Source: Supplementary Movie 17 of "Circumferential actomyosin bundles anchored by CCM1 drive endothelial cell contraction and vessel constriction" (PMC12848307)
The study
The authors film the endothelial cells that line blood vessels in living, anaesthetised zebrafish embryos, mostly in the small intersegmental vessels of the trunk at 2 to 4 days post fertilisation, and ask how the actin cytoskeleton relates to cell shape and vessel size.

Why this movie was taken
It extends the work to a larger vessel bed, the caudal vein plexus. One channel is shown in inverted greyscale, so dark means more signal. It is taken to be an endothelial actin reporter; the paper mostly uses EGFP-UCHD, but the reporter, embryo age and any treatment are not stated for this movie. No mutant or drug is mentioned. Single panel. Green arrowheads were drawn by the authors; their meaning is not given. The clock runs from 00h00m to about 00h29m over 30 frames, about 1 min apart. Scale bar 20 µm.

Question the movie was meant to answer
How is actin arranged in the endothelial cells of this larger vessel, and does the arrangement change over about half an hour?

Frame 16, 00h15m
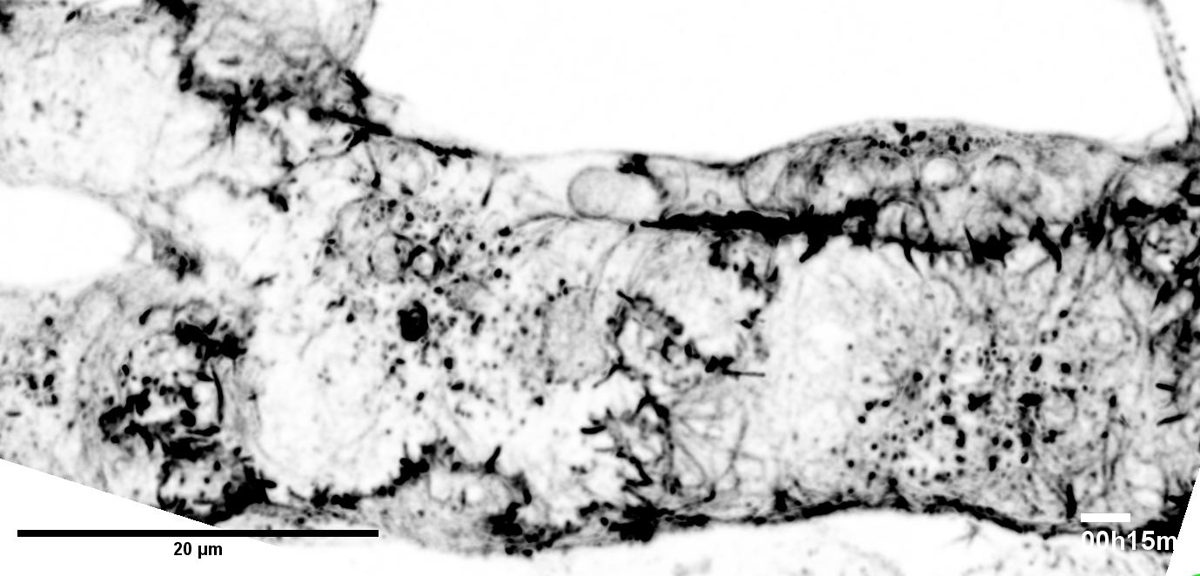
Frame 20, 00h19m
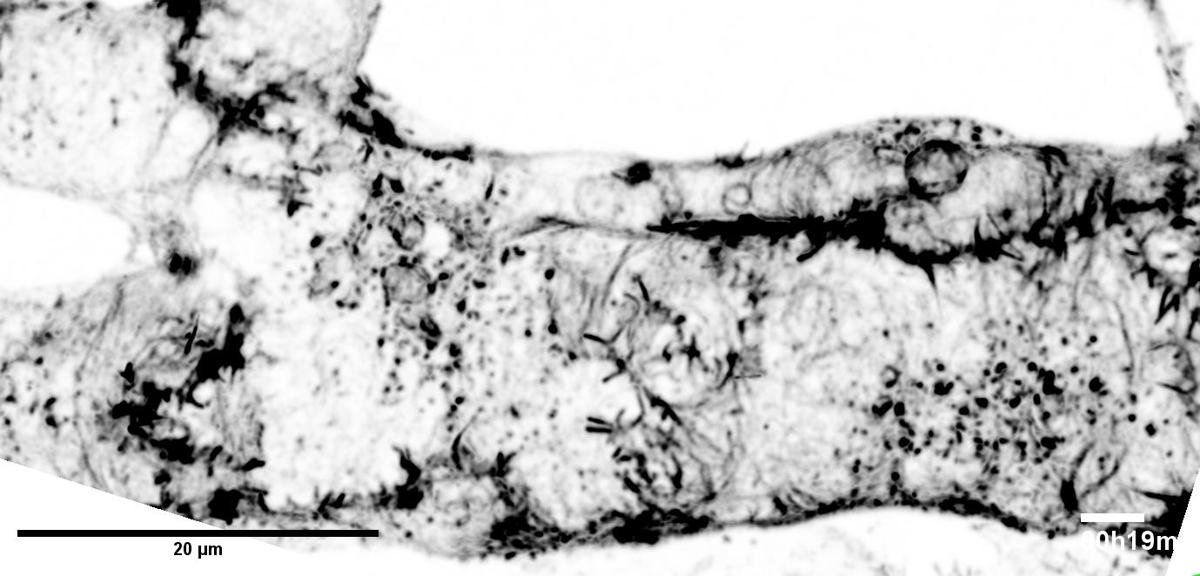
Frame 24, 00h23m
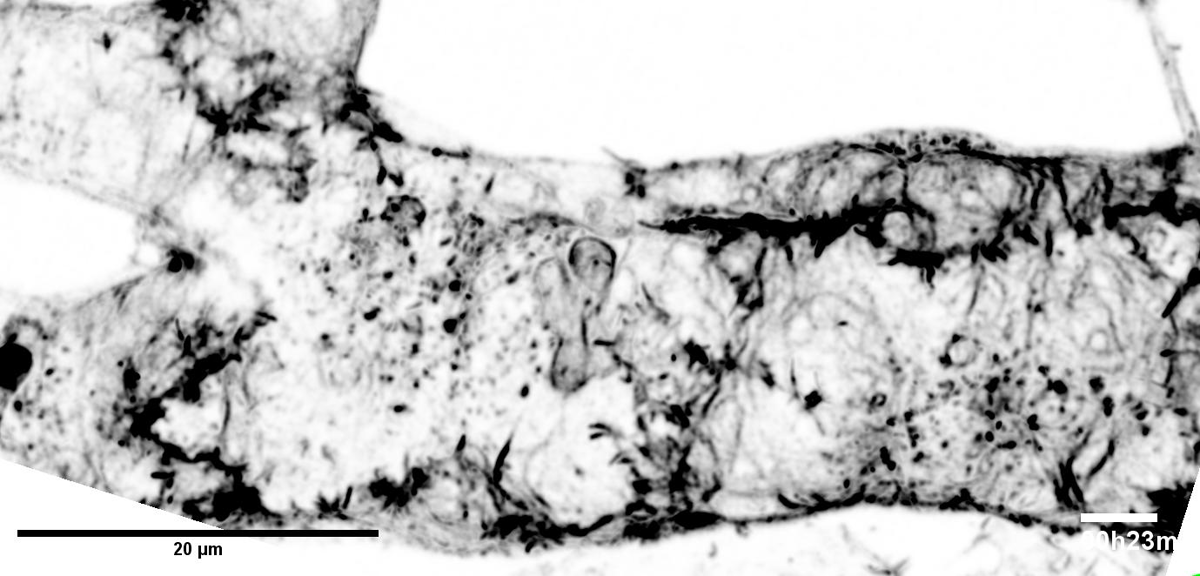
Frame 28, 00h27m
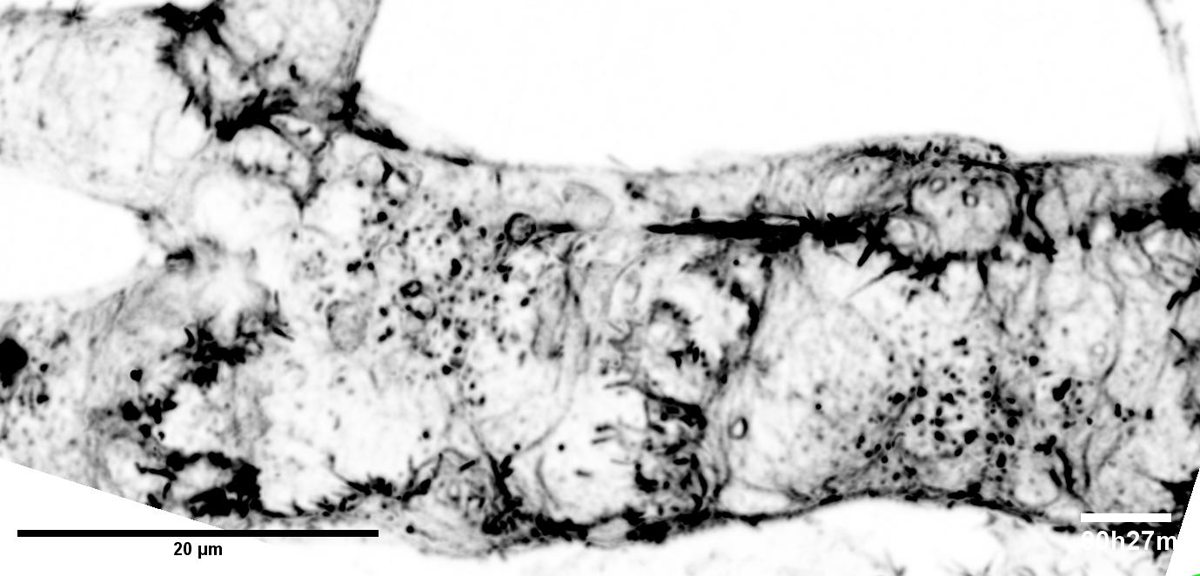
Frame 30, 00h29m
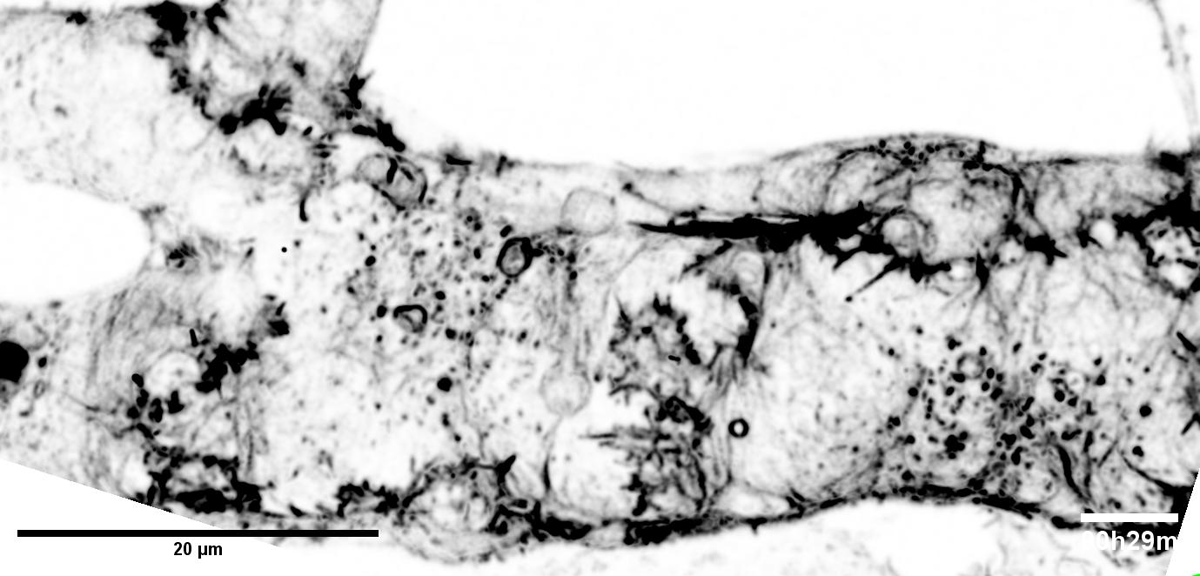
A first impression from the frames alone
A pre-existing pale spot gains and then loses an actin coat without moving. Seen: a round pale spot about 1 µm wide has little actin at 23 min, is rimmed at 24, carries a dense smooth ring at 25, thins at 26 and is faint at 27, with almost no displacement. Known: actin can coat endocytic, macropinocytic or secretory vesicles. Inference: the compartment came before its coat, so this is an actin flash on an existing vesicle, not a cup forming by protrusion. A scavenging vein makes uptake plausible, but direction and cargo are unknown. It is the cleanest single event in the movie and is not covered by the background.

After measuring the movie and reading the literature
A tiny actin ring forms, then fades
In one cell lining a zebrafish tail vein, a pale spot about 1 µm wide was replaced within a minute by a smaller, denser actin ring that then faded over two to three minutes, and the film cannot show what the spot was.

What cannot be tested comes first: with one actin channel, projected, at one frame a minute, nothing here shows a membrane, a sealed vesicle, uptake or force. Two checks also went against the first account. The pale centre is unusual in only one frame, 23 min (1.2 percentile of its surroundings), and ordinary after the ring (30-38 percentile). Local drift is near zero, so the spot moves about 0.45 µm over four minutes instead of staying fixed.

What is seen: in the right-hand cell of the caudal vein plexus, a faint rim 1.17 µm wide around a pale centre appears at 23 min. At 24 min a ring of 0.61 µm stands there; at 25 min it is dense; it fades by 27 and is near background at 28. Rim signal goes from 79 to 236 and back to 65, over a background near 40. Only 2 of 250 random actin-poor sites matched the first faint rim. The wide stage is a single frame with an unstable fit, so two unrelated objects remain possible.

How general is it? Of the 16 strongest detected sites, three are isolated rings sustained for three frames. Two of the three follow a wider, fainter rim, and two of the three gain and lose actin; only the target does both. One is cut off by the end of the film and one comes out of a clump. No such ring was found in three other movies; in the aorta a pasted-in copy at 60% strength was recovered 8 of 10 times, so the absence there carries some weight. There is no second vein movie.

My best reading, at about 65%, is a small rounded compartment or membrane bulge that briefly gained an actin coat and narrowed. The leading form, about 40%, is a small relative of the bulbs the authors mark but do not discuss. The nearest paper opened shows zebrafish endothelial blebs with little actin when wide, then actin assembly before retraction. A macropinosome losing its coat is weaker now, because no lasting vesicle is shown. A secretory granule or an end-on surface ring remains possible.

The first reader's 'flash on an existing vesicle' is thus partly supported: a pale, faintly rimmed spot precedes the dense ring by one frame, but an existing vesicle is not shown. What is left as new is one unreported example in this vein of a known kind of event. A membrane marker, injected dextran and images every few seconds would decide.

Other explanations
1. New macropinosome losing an actin coat (about 20%, lowered). For: such coats peak and are shed in cultured cells. Against: the pale centre is not unusual after the ring (30th and 38th percentile); no cup, cargo or membrane marker. Untested.
2. Coat on a fused secretory granule (about 10%). For: actin rings on fused endothelial granules; coats compress fused granules in lung cells. Against: no stimulus or granule marker.
3. End-on protrusion, dimple, cup or other surface actin ring (about 20%). For: projection cannot exclude it. Against: smooth round outline in an actin-poor area.
4. Two unrelated objects, or an image-processing effect (about 10%). For: the wide stage is one frame, a minute before the ring; the fit there is unstable. Against: 0.8% random rate, local drift near zero, no saturation at onset; ring A repeats the wide-to-small step.

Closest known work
Nearest: PMC7603353 (opened). Zebrafish endothelial blebs have little actin when wide, then actomyosin reassembles before retraction, with actin inversely related to bleb area. Differs: blebs induced by Marcksl1 overexpression, in other trunk vessels. Left as new: one such sequence in caudal vein with no overexpression stated, if it is a bleb.
PMC8590015 (opened): new macropinosomes in cultured cells carry a transient dense actin coat, are squeezed and lose it; about 40 s Phafin2 pulse.
PMC8794916 (opened): actin rings on fused Weibel-Palade bodies in histamine-stimulated HUVEC.
PMC4359923 (opened): actin coat forms in 7.4 s then contracts on fused lamellar bodies.
PMC9944300 (opening only): inverse-bleb model. PMC6485462, which I tried from memory as the inverse-bleb paper, could not be opened. Searches for a caudal-vein case showed none in titles and openings.

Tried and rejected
Detector without a clear-surround rule returned gaps between junction spikes; a check ended before printing numbers or reaching the aorta; aorta rerun in checks, the latter ending before the ISV movie, which was run in a check. Whole-upper-field drift correction was dropped: local drift is near zero. My claim that the pale centre outlives the ring was dropped. Integrated excess was dropped because neighbours contaminate it (false excess at f30). The 0.61 to 0.72 µm change is not claimed as re-expansion: one pixel in radius. The event at (414,481) is not counted: its wide stage is visible by eye at f5 but the fit gave -7 to -8 there.

